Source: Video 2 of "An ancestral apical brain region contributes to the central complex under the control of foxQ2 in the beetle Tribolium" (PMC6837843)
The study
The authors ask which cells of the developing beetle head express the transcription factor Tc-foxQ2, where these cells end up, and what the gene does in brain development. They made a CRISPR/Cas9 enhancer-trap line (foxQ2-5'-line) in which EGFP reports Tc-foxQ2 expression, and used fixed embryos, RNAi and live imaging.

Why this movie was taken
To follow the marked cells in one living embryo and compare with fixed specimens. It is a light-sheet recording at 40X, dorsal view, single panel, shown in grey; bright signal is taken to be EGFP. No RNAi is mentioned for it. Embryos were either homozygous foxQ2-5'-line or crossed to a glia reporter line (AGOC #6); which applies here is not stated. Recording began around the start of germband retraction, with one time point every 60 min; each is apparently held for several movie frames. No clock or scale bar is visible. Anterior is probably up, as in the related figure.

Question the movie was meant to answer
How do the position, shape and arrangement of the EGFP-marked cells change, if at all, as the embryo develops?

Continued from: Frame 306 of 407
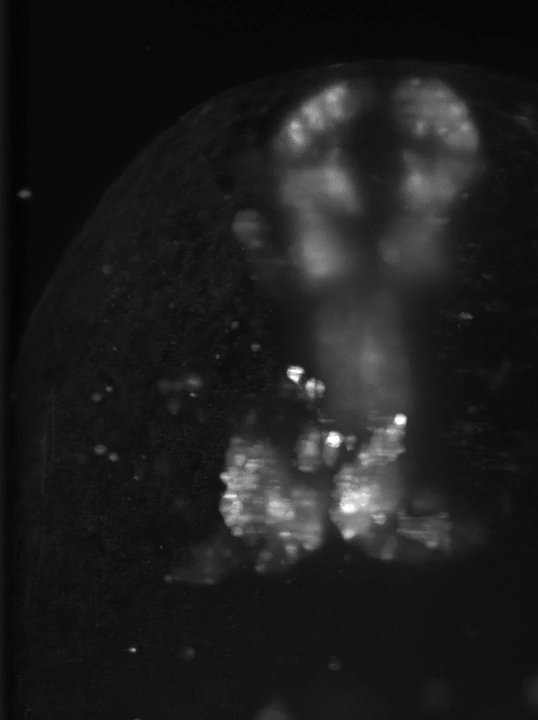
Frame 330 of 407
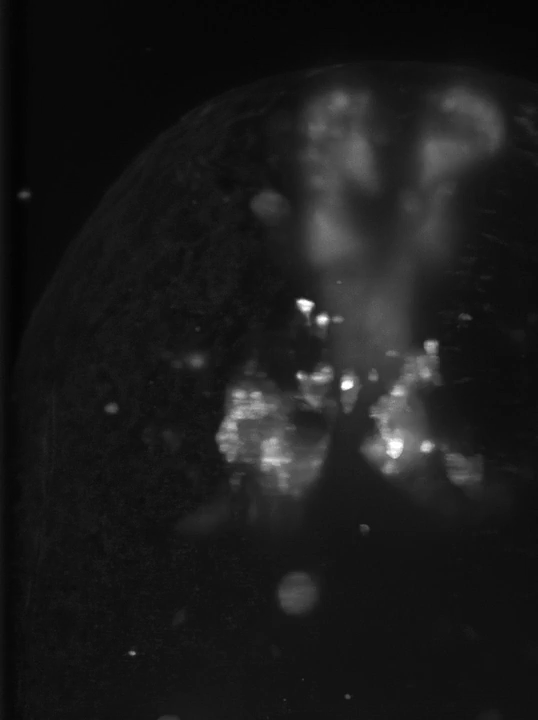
The head is probably beginning to rotate toward the ventral side, which carries the dorsally placed brain forward. The marked groups first slip slightly backward, then advance, with the largest step at the last time point; the domes stay behind and blur as the brain approaches. In the study's companion recording, a side view shows the same order: a few hours after the lurch, the brain tips forward over the back while the labrum swings ventrally. Here depth is not visible, so the blurring domes are only indirect evidence of it. A large round body behind the brain moves forward before the brain does, so yolk also shifts, whether pushing or filling space.

The midline gap widens into a wedge open toward the rear, mainly because the partner cluster moves laterally while the near cluster holds. The paired midline groups separate less. This graded spread suggests deformation of the brain, although the changing viewing angle and a roll toward the partner side, which the domes also follow, probably contribute. The earlier near-contact was therefore not a stable fusion.

The near cluster opens into a crescent around a dark hollow, its smooth, dim medial rim curving toward the midline group. Neuropil, with EGFP-filled fibres beside unmarked tissue, is possible, but defocused cells would look similar. The teardrop body keeps its tapered end, strengthening the case for an attached cell with a process.

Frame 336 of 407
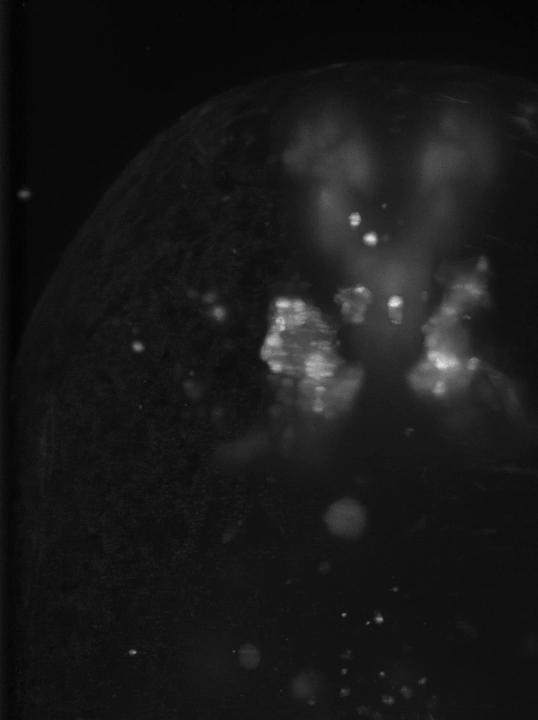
The head continues to rotate ventrally, so the brain makes another large step forward, also shifting toward the partner side, almost as one rigid piece. The strongest EGFP foci of the two clusters keep their spacing, and the midline groups and the small bodies ahead travel nearly as far. The large round yolk body behind also follows, while smaller yolk bodies to the side move less, so yolk probably moves into the space the brain leaves. The domes do not advance and blur further, as expected if the labrum is swinging down to the far, ventral side while the brain comes over the top. A head tipping over explains both changes better than yolk flow carrying the brain alone. It is not head involution, because Tribolium larvae keep a non-involuted head.

The near cluster's hollow opens medially as the dim rim linking it to the midline group disappears, which weakens the neuropil reading. The wedge between the halves widens mainly at these faint margins, so tilt may explain it. The teardrop body loses its tapered end, leaving a process unproven, and the partner's lateral patch fades into a streak, probably deeper.

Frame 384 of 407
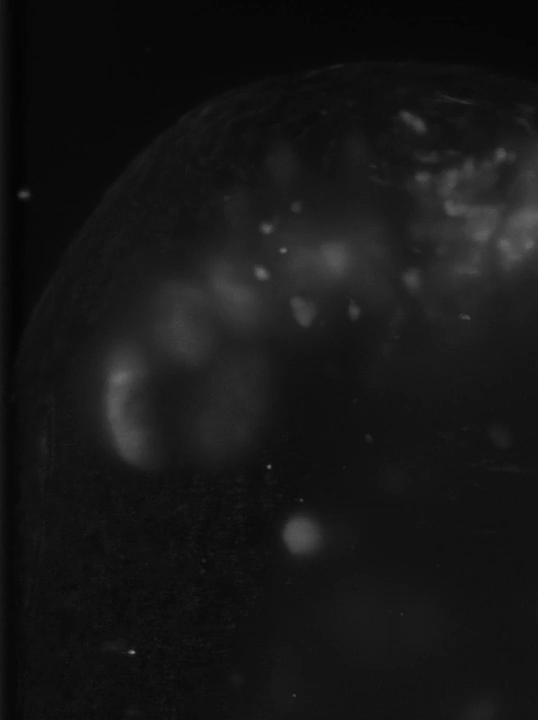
The head completes its ventral rotation, and the embryo then seems to roll about its long axis. The brain advances quickly over the first two time points and comes to lie at the anterior pole, over the fading domes. It then stops advancing and drifts toward the partner side. Meanwhile a blurred crescent, newly visible lateral to the brain, moves steadily the opposite way. Opposite motion at different depths fits a roll of the body or head. Muscle contraction could drive it, but nothing here reports muscle. Other work saw only rare, moderate rotation this late (PMC4786423), so such a roll may be unusual.

The crescent ends a curved row of dim patches reaching back toward the head, which becomes clearer as the brain turns; a broader, fainter patch appears beside it. This is probably the labrum, now on the ventral side and seen through the embryo. The domes vanished just before, and in the companion side view the rotated labrum is a similar row of patches ending in a bright, backward-bent tip. Glia are unlikely, because the glial reporter there has a separate colour channel. Other ventral head tissue is not excluded.

The midline gap narrows again, probably through foreshortening. The near cluster elongates, then breaks into ragged strands; tilt, motion and defocus explain this at least as well as dispersal or loss of EGFP.

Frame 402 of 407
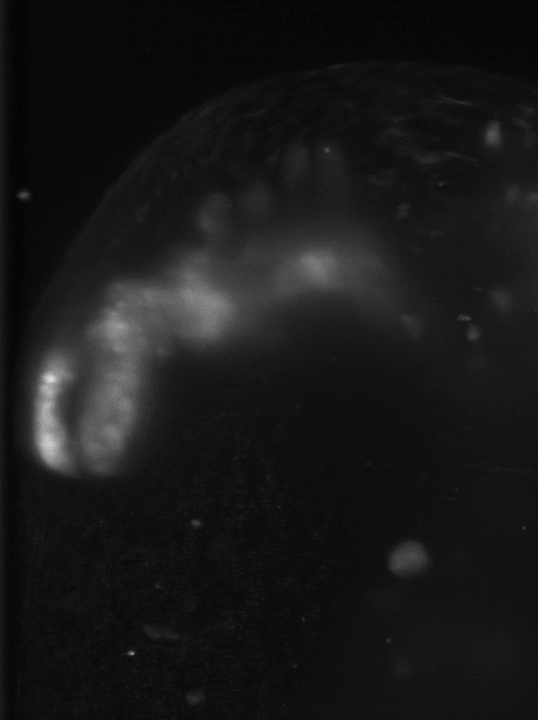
The embryo keeps turning inside the egg, faster over the last two time points, and this carries the marked brain out of view across the partner side. Only a few of its bodies remain there, so the loss of the clusters says nothing about foxQ2 expression or cell fate. The large round yolk body follows the brain, while the crescent and the patch beside it swing the opposite way. That patch travels farther than the crescent nearer the body's edge, as expected when a rounded body rolls, whereas the signal near the middle hardly shifts.

The rolling tissue sharpens and brightens, probably because it rises into better focus rather than switching on EGFP. The crescent and patch now form two textured strips separated by a narrow cleft, close in length to the two domes seen earlier, so they are probably the paired lobes of the labrum seen partly from the side. The dim patches join into a curved band linking them to the head, as labral tissue does in the study's companion side view; separate segmental units no longer fit. Small rounded bodies ahead of the band become clearer but cannot be identified. If the labral reading is right, this signal is foxQ2-reporter EGFP rather than glia.

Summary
In Tribolium, EGFP from the foxQ2 enhancer trap marks part of the anterior head; because EGFP is stable, it can outlast gene activity. The image changes once every six movie frames, so at one time point per hour the recording spans 67 hours.

At frame 1 (0 h), near germband retraction, an oblique band of marked cells and a blurred partner lie in the head. By frame 84 (about 14 h), each side has an anterior core with a faint dome, probably a labral bud, and a posterior brain cluster, strongest on the near side. The domes grow forward. The clusters converge in bouts, with a pause around frames 132–156 (22–26 h), and nearly meet by frame 252 (42 h), turning into a V. Bilateral head morphogenesis, perhaps with cells packing beneath the neuroectoderm, probably drives this.

The brain then slides backward from the domes and lurches back and forth at frames 300–306 (50–51 h), probably as the extraembryonic membranes withdraw. At frames 324–348 (54–58 h) the head rotates ventrally: the brain moves forward while the domes fade. A roll of the embryo then carries the brain out of view by frame 402 (67 h).

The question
Partly answered. The marked groups change position, shape and arrangement. An initial band separates into anterior and posterior domains (frames 1–84). The anterior domains lengthen into the probable labrum. The posterior clusters converge on the midline, changing from lobed masses through wedges to oblique bands (84–252), and finally to a block and a compact focus just short of contact (300). Opposite movements of the two sides, including the lateral patches (216), support real tissue convergence over embryo drift.

Single cells, divisions and neuroblasts cannot be followed through saturation, depth changes and hourly sampling, so migration and lineage remain open. Midline fibres are unproven. Changes after 300 mostly reflect movement of the head and body.

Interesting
1. Small, rounded, often bright-outlined bodies come and go at the cluster edges (frames 156, 186, 252). They could be dying cells trimming the brain. My confidence is low to moderate, since dividing or sinking cells look similar. Imaging every few minutes with a nuclear marker, plus cleaved-caspase staining, would test this.

2. The domes stay nearly still while the posterior clusters slide backward (252–282). They are very probably the labrum, which requires foxQ2 (PMC5592812) and elongates in the same place in the companion recording. The paired strips and curved band of the last frames are probably the same labrum, swung ventrally. Tracking photoconverted dome cells through the rotation would test this.

3. The brain jumps backward at frame 300, rebounds by 306 and moves forward from 324. Fine specks beside the head halve at the jump and do not recover, which fits serosal withdrawal (PMC4786423). The companion recording repeats the sequence: a small step back and forward, then ventral head rotation about three hours later. The sequence is clear, its cause inferred. Faster imaging with membrane and muscle reporters would time it; blocking serosal withdrawal or muscle activity would test each cause.

